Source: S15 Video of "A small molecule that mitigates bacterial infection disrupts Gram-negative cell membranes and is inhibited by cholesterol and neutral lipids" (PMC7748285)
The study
The authors examine JD1, a small, highly lipophilic compound picked from a chemical library screen in Salmonella-infected macrophages. They ask how it acts on bacteria and whether, and at what dose, it affects mammalian cells.

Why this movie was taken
It belongs to a dose series (0.25 to 64 µM) testing JD1 on host cells; this is the highest dose. RAW 264.7 mouse macrophage-like cells, with no infection described for this assay, were stained with Nile red (red), a lipophilic dye that fluoresces when it integrates into membranes. A low level of dye stayed in the medium. JD1 was then added and live cells were imaged on a confocal system with a 40x objective. Fluorescence images are maximum projections of five planes over 15 µm; the grey background appears to be transmitted light. Single panel, 17 frames, one per hour, printed clock 0 to 16 hours. Scale bar 20 µm. The printed "D13" is not explained in the paper.

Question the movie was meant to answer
Do the cells' shape, number or Nile red staining change over time at this dose, and if so, when and how?

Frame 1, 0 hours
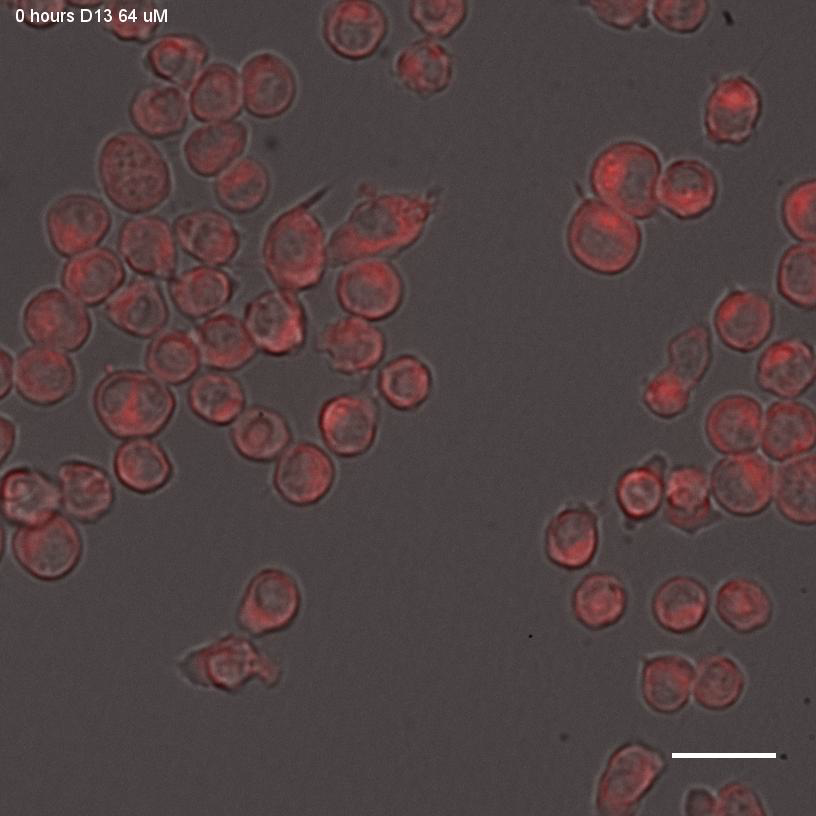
RAW 264.7 cells are mouse macrophage-like cells that adhere loosely, crawl, ruffle and divide, roughly doubling within a day in good culture. Their lipid bilayers bound the cell and fold into ER, Golgi, mitochondria and endosomes, while neutral fat is stored in lipid droplets. Nile red partitions into all of these and fluoresces strongly only in a lipophilic setting, so its signal reports how much accessible lipid there is and how nonpolar its surroundings are. Dye left in the medium can also stain membrane that is made or exposed later. A lipophilic compound such as JD1 could insert into these same bilayers; at 64 µM, the test is whether host cells keep their shape, barrier and capacity to divide.

At 0 hours the population looks largely intact. Most cells are smooth, rounded and 11–15 µm across, touching in loose clusters, and a few are elongated with pointed processes, showing that they can adhere and polarise. Nile red marks the cell edge and cytoplasm, often concentrated to one side of a dimmer, probably nuclear, region. Staining already varies: a small bright cell abuts a pale one, and a few cells are irregular. As JD1 has just been added, this is a near-baseline rather than a strictly untreated state.

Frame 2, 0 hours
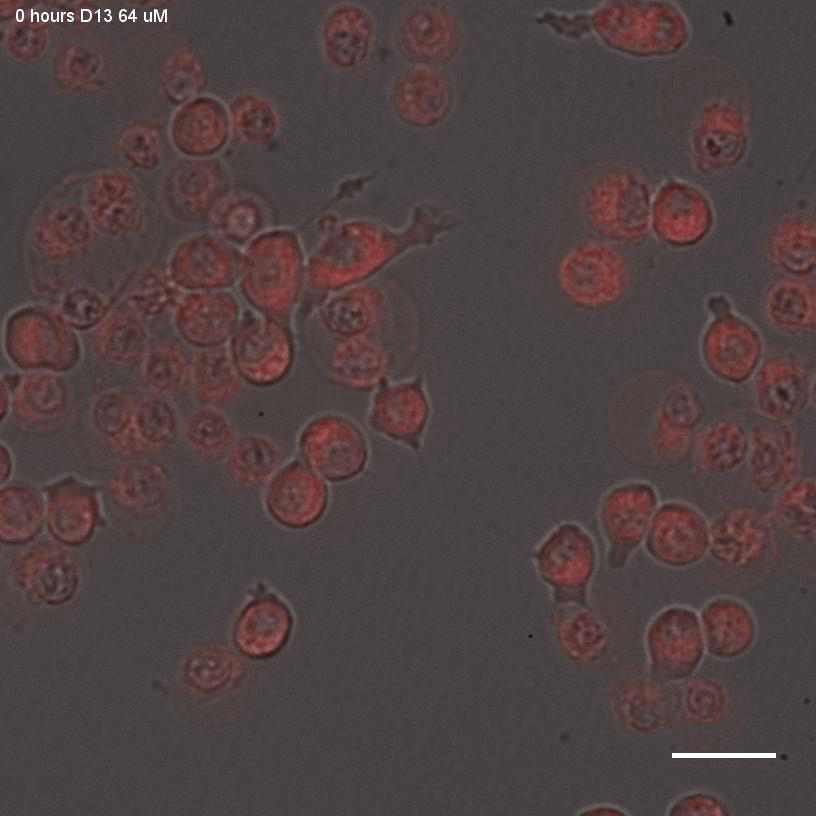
About two thirds of the macrophages have abruptly lost their integrity, while their neighbours remain intact. The affected cells have lost their sharp, refractile border and turned granular, and several sit inside or beside huge, faint balloons, the widest about 25 µm. This looks like lytic, necrosis-like death: the plasma membrane probably became leaky, water entered, membrane lifted off the cytoskeleton, and soluble cytoplasm escaped, lowering optical contrast. Crisp cells right beside them argue against a focus shift.

Nile red reports the failure too. The cells that collapsed lose about a third of the signal over their bodies, while intact neighbours keep theirs, so bleaching is not the main cause. Lipid may have spread into the faint balloons, which the dye thinly outlines, or the dye's surroundings may have become more watery; displacement by JD1 is also possible. No permeability dye confirms that the barrier has failed.

The remaining cells keep smooth, dark edges, and several extend stubby or fan-like processes, so they can still remodel actin. Susceptibility is therefore uneven. JD1 at 64 µM is the likely cause, though this movie alone cannot exclude handling or light damage. The clock still reads 0 hours although frames are an hour apart, so the collapse took about an hour or less.

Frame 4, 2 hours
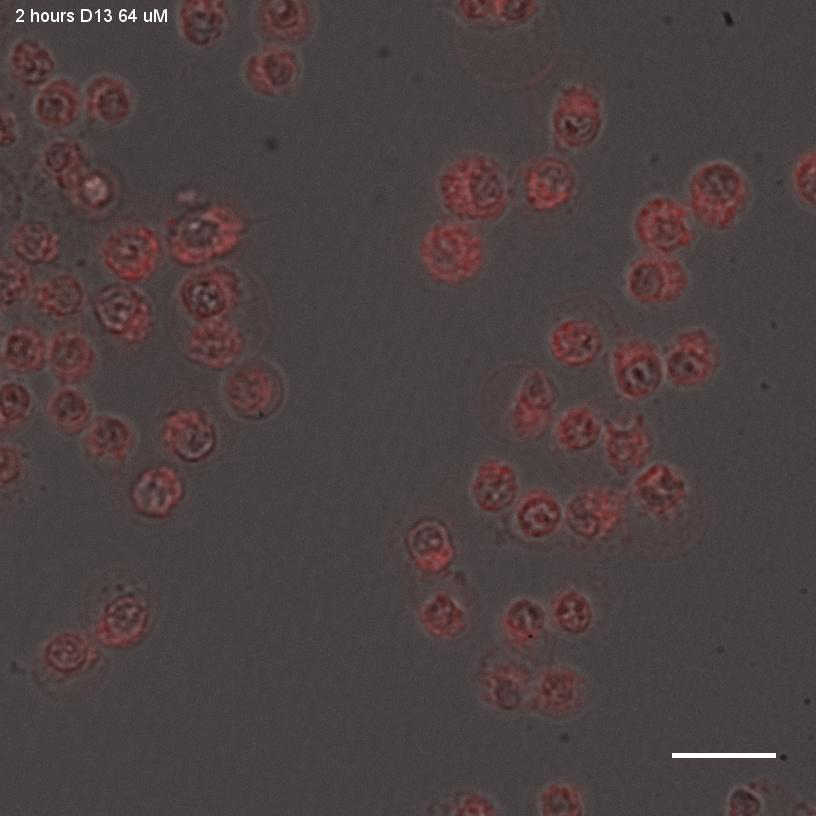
The surviving macrophages have now failed too, so the uneven susceptibility noted earlier was mainly a difference in timing. The spiky cell beside the ballooned pair first withdrew its points and became a smooth sphere, then faded inside a thin, swollen envelope. The large polarised cell pulled in its fan-like process before turning granular. Loss of adhesion and actin-based protrusion therefore preceded visible loss of integrity in these cells, probably as ion balance and ATP failed and water entered through a damaged membrane. The pair at the top edge fails late as well and raises a balloon about 20 µm wide.

Almost no cell keeps a sharp refractile border or a process, and none is visibly dividing. The bodies stay in place relative to one another, because the common displacement is field drift, not crawling. The late-failing cells lose about a fifth of their Nile red signal as they collapse, whereas bodies that failed earlier hold theirs or gain slightly, so the drop goes with each cell's own failure. The remaining stain is coarse and patchy around more distinct nuclei, consistent with internal membranes remaining after soluble cytoplasm leaks out. Older balloons also persist, and I see no widespread apoptotic fragmentation, which favours lytic death. Repeated clock labels leave the exact timing uncertain.

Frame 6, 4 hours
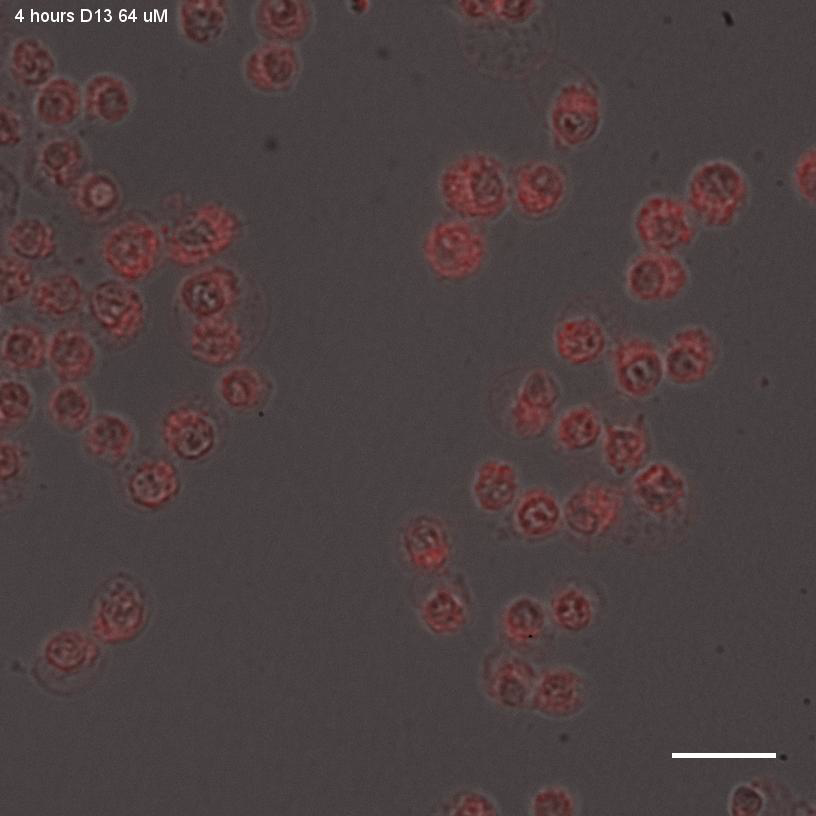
The macrophages have now finished losing their integrity, and the population is settling into stable remains. The clearest late event is in the formerly spiky cell beside the ballooned pair: at 2 hours its granular body still filled a smooth, swollen envelope, but that envelope gave way by the next frame, leaving a smaller, off-centre body with a faint fringe. Swelling, then rupture and collapse, supports the lytic reading, since an envelope that holds water under tension deflates once it tears.

Elsewhere the bodies barely change. None spreads, crawls, divides or regains a refractile edge, so I see no recovery. Some balloons look slightly smaller or more wrinkled, and the large one near the top edge now looks speckled, perhaps because it is deflating or collecting debris. Nile red stays coarse and patchy around the nuclei and edges up by about 4% per body, so the fall that accompanied lysis does not continue. The lipid-rich internal membranes probably outlast the cell's barrier; staining alone is therefore no sign of viability.

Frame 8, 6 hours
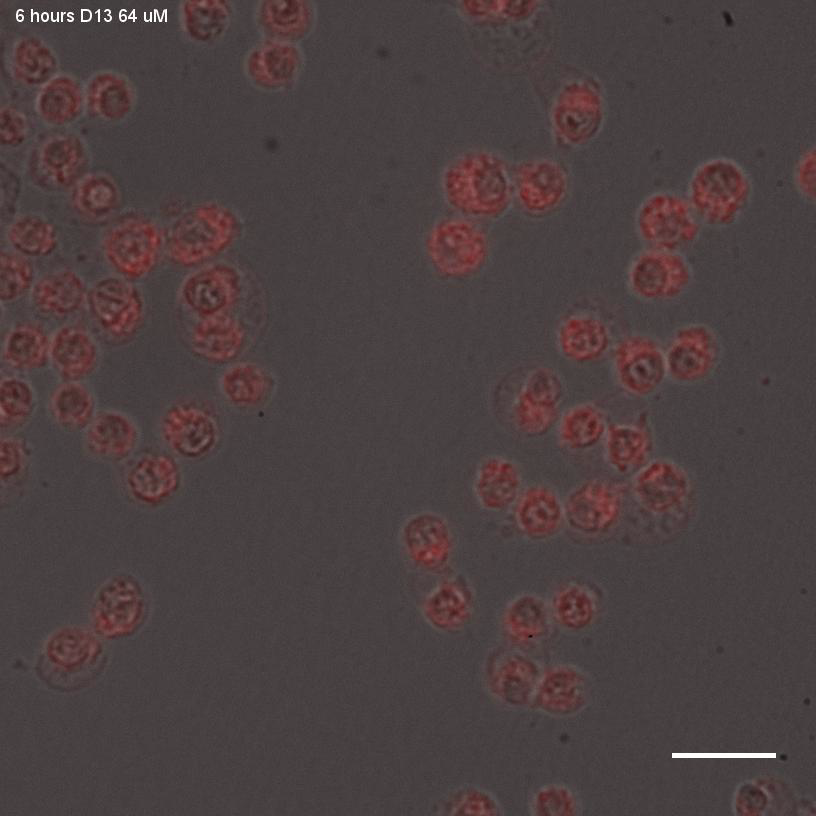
The macrophages show no recovery, and the only clear movement left is in their detached membranes, which are slowly drawing in. The far edge of the balloon around the two-lobed body, probably the pale and bright cells that touched at the start, moves inward by about 1 µm and darkens. The top-edge balloon becomes smaller and more speckled, while a thin membrane sheet still joins it to the isolated cell below. A closed balloon that slowly loses solute and water would contract in this way; slack, torn membrane settling onto the body could look similar.

The bodies keep their positions relative to one another, and none rounds up sharply, extends a new process or divides. The short spikes on one body near the two-lobed body largely keep their shape, so they are more likely fixed remnants than active protrusions. In a few bodies the sharp internal nuclear contrast softens, perhaps as chromatin disperses, though a slight focus change could do the same.

Nile red remains coarse around the nuclei with no loss and a gain of about 2%. The collapsed ER and other internal membranes therefore probably still hold dye hours after barrier failure, so the damage at this dose looks early and lasting.

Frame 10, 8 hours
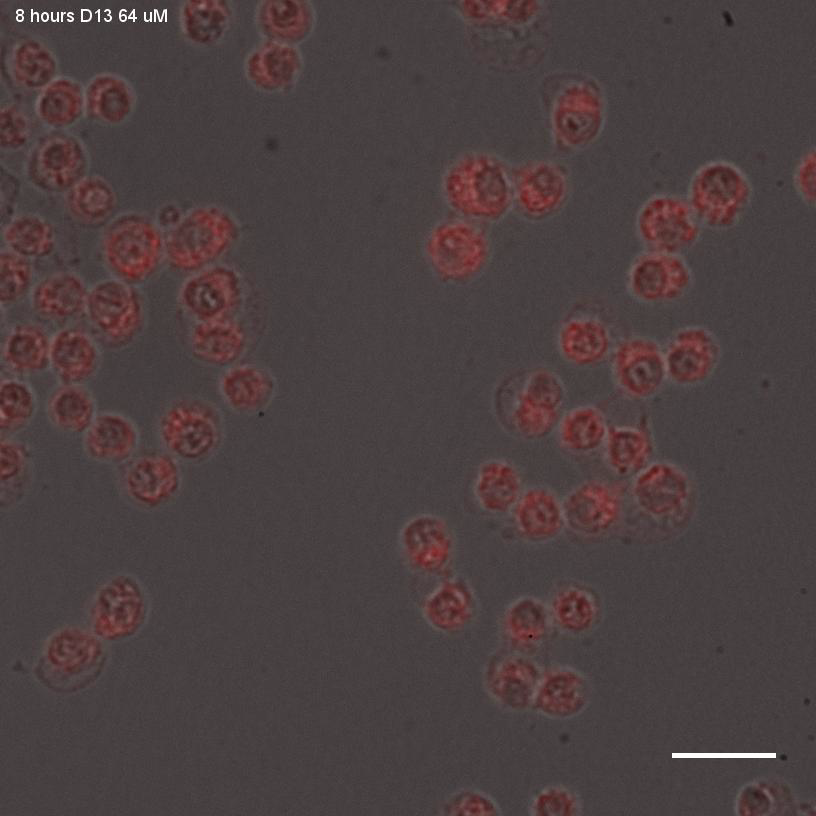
The macrophages remain dead, with no sign of repair or regrowth, while their detached membranes keep contracting. The top-edge balloon, about 20 µm wide at 2 hours, has drawn in to about 15 µm. The sheet that joined it to the isolated cell below lets go of the balloon and pulls back into a compact, curved cap on that cell. The balloon beside the two-lobed body also tightens and its edge darkens. Slack bilayer recoiling, or closed envelopes losing solute and water, would explain this; neither needs a living cell.

A small vesicle beside the large oval cell becomes sharp, but it is probably not newly made: a bright, blurred body has hung there since about 2 hours, so it more likely settled into focus. The bodies keep the same arrangement, none spreads, divides or regains a refractile edge, and the spikes beside the two-lobed body are still in place.

Nile red stays coarse around the nuclei and rises by about 3%, with no body clearly dimmer. The internal membranes probably remain largely in place and may still be taking up the low level of dye left in the medium.

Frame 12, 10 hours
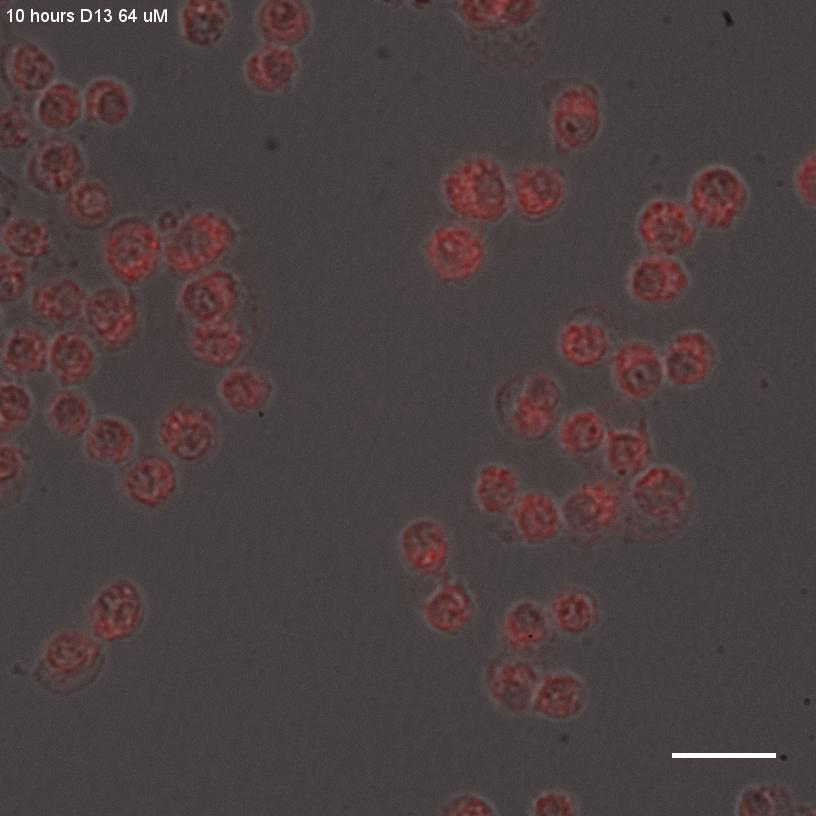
The macrophages remain stable remains, with no recovery and little further breakdown. Their bodies keep the same arrangement through 10 hours, and none spreads, divides or regains a refractile edge. The fixed spikes beside the two-lobed body and most balloons also persist. Without energy-dependent remodelling, only slow passive change is left: cross-linked protein and cytoskeleton may hold the bodies together while detached membrane settles around them.

That settling is slowing down. The far edge of the balloon beside the two-lobed body creeps inward by only about 0.2 µm, against roughly 1 µm between 4 and 6 hours, as expected if membrane tension or a solute gradient is running out. The curved cap above the isolated cell stays where it formed, so the retraction was a lasting change rather than a focus flicker. The small vesicle beside the large oval cell also persists, and the top-edge balloon stays speckled but rounded.

Nile red remains coarse around the nuclei and gains about another 2%, so the lipid-rich internal membranes probably still bind dye many hours after barrier failure. The softer nuclear contrast in a few bodies is no firm evidence of chromatin loss.

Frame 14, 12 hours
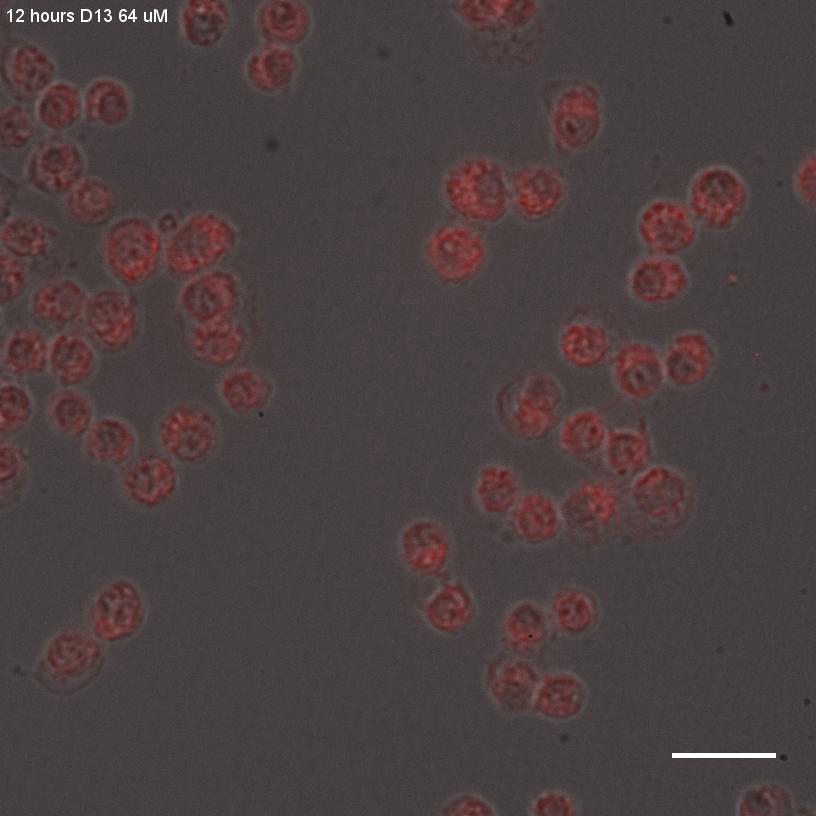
The macrophages stay inert through 12 hours, with no sign that any cell survived to repopulate the field. The bodies keep the same arrangement, the spikes beside the two-lobed body have not moved, and none regains a refractile edge or divides. A healthy culture would normally be well into a doubling by now, so the loss of growth at this dose looks complete within this field.

Nuclear structure is the part still changing. The upper body of the stacked pair kept a strongly contrasted nucleus at 4 hours, but about a third of that contrast has gone, more than in most bodies. Its chromatin is probably dispersing, as nucleases act or packing loosens in a dead cell, although no DNA dye shows this and focus may add to it.

Detached membranes barely move. The top-edge balloon is a coarse but still rounded remnant, and the envelope beside the stacked pair stays a broken, dotted line.

Nile red remains coarse around the nuclei and is about 7% above its 4-hour level, still without loss. Two tiny dye-positive specks appear in the medium, possibly shed membrane or dye aggregates, but they are too few to indicate that the bodies are breaking up.

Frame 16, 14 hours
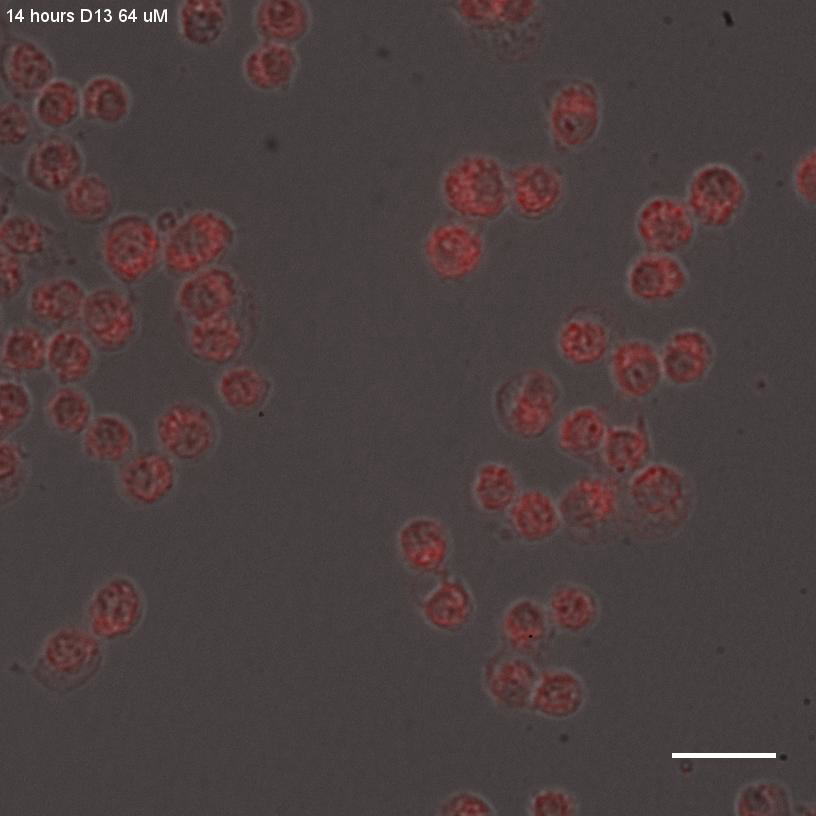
The macrophages stay inert through 14 hours, and even passive change has nearly stopped. Every body keeps its place relative to its neighbours, the spikes beside the two-lobed body are unmoved, and none spreads, divides or regains a refractile edge. The dead bodies also stay put, probably because residual adhesions and cross-linked protein still anchor them without any metabolism.

Detached membrane persists too. The edge of the balloon beside the two-lobed body moves by only about 0.2 µm, and the envelope beside the stacked pair is still traceable, so the contraction of the earlier hours has almost run its course. Dead membrane can evidently keep its form for hours once any driving gradient is spent.

Nile red remains coarse around the nuclei and its slow rise has flattened to about 1%, so internal membranes probably still hold dye and may be close to equilibrium with the dye in the medium. The two dye-positive specks have gone, and other particles come and go in the medium, which fits drifting debris or dye aggregates rather than progressive shedding from these bodies.

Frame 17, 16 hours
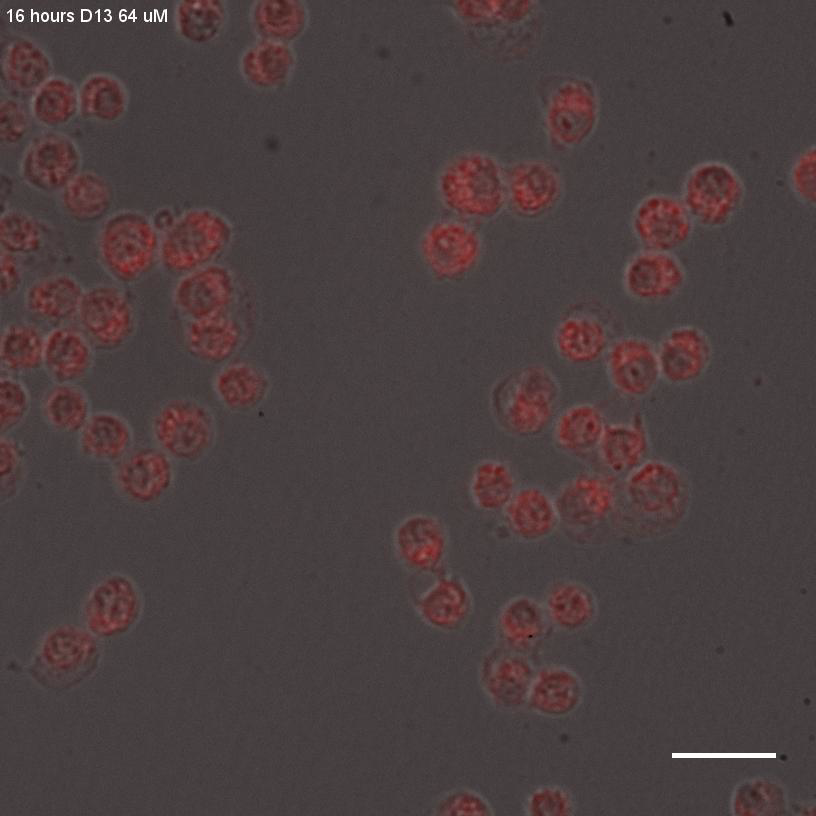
The macrophages end the movie as inert, membrane-rich remains. Through 16 hours every body keeps its place relative to its neighbours, the spikes beside the two-lobed body have not moved, and none spreads, divides or regains a refractile edge. The dark spots inside several bodies persist and the detached envelopes are still traceable, so internal structure and loose bilayer both outlast the cell's barrier.

Nile red keeps its coarse pattern around the nuclei and is steady over the last frames, about 10% above its 4-hour level in most bodies. Lipid has therefore not been lost from the remains; they have probably taken up a little more dye, or exposed more lipid to it.

At this dose, then, shape fails within the first few hours through swelling and probable lysis, and Nile red falls as each cell fails, then creeps back slightly. Neither body number nor later staining reports survival. Rapid ballooning fits JD1 disturbing host membranes directly, but ATP collapse could also cause it. This movie shows no untreated cells and no permeability dye, so the lower doses are needed to place the threshold.

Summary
RAW 264.7 macrophages depend on an intact plasma membrane, ion pumping and an actin cortex to hold volume, shape and adhesion. Near baseline at 0 hours, most were smooth, refractile and in loose clusters, and a few were polarised with processes. By the next frame, about an hour later although the clock label repeats, about two thirds had turned granular, and some raised faint balloons up to about 25 µm wide. The remaining cells retracted their processes, rounded and failed by about the second 2-hour frame. A late swollen envelope collapsed around 4 hours. This sequence fits lytic death, probably from membrane leakage or loss of ion balance. Nile red fell as cells failed, by about a third in the early group and a fifth in the late group, while cells still intact kept theirs; what remained was coarse and lay around nuclei. From about 4 to 16 hours the bodies stayed inert. Their balloons slowly contracted, at a falling rate, and Nile red crept up by about 10%, but no cell visibly recovered, crawled or divided.

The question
The movie answers clearly for shape and staining, and partly for number and cause. Shape changes early: cells are intact in the first frame, about two thirds have failed in the second, and nearly all by the second 2-hour frame. Nile red changes in two phases: a drop tied to each cell's failure, then a small, steady rise in the dead remains. Fewer bodies are in view after the first frames mainly because the field drifted; trackable bodies persist without visible division, so number does not report survival. JD1 is the likely cause. In the companion movies on the same clock, cells at 0.25 µM stay intact and crowd the field by 16 hours, most at 16 µM are still intact at 4 hours, and those at 32 µM fail mainly between 2 and 8 hours. Handling or light alone is therefore an unlikely cause. No permeability dye or sub-hour timing is available.

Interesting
1. Neighbouring macrophages fail at different times. Cell-cycle stage, membrane composition or compound uptake could set susceptibility. The staggering is clear, its cause a guess. Minute-scale imaging with a cell-cycle reporter, a cholesterol probe and a permeability dye would test it.

2. Only some cells raise large, often one-sided balloons, which then shrink for hours; one goes from about 20 to 15 µm. In pyroptotic macrophages, balloons persist when NINJ1-driven rupture is blocked (PMC9754625), so a balloon may be a membrane that leaks small solutes but is not yet torn. Parental RAW 264.7 cells lack ASC (PMC9754625), which makes ASC-dependent pyroptosis unlikely. I am confident of ballooning and shrinkage, not the mechanism. Osmoprotectants, sized dextrans and NINJ1-deficient cells would test it.

3. Nile red drops at lysis, then rises in dead bodies. In Staphylococcus, JD1 instead raises Nile red puncta within minutes (PMC8510524). Lipid may be lost to balloons, or the dye's surroundings may become more watery, with dye from the medium refilling the remains later. The two phases are clear, the explanation uncertain. A spectral Nile red measurement, an organelle marker and cells lysed with detergent or toxin would test it.

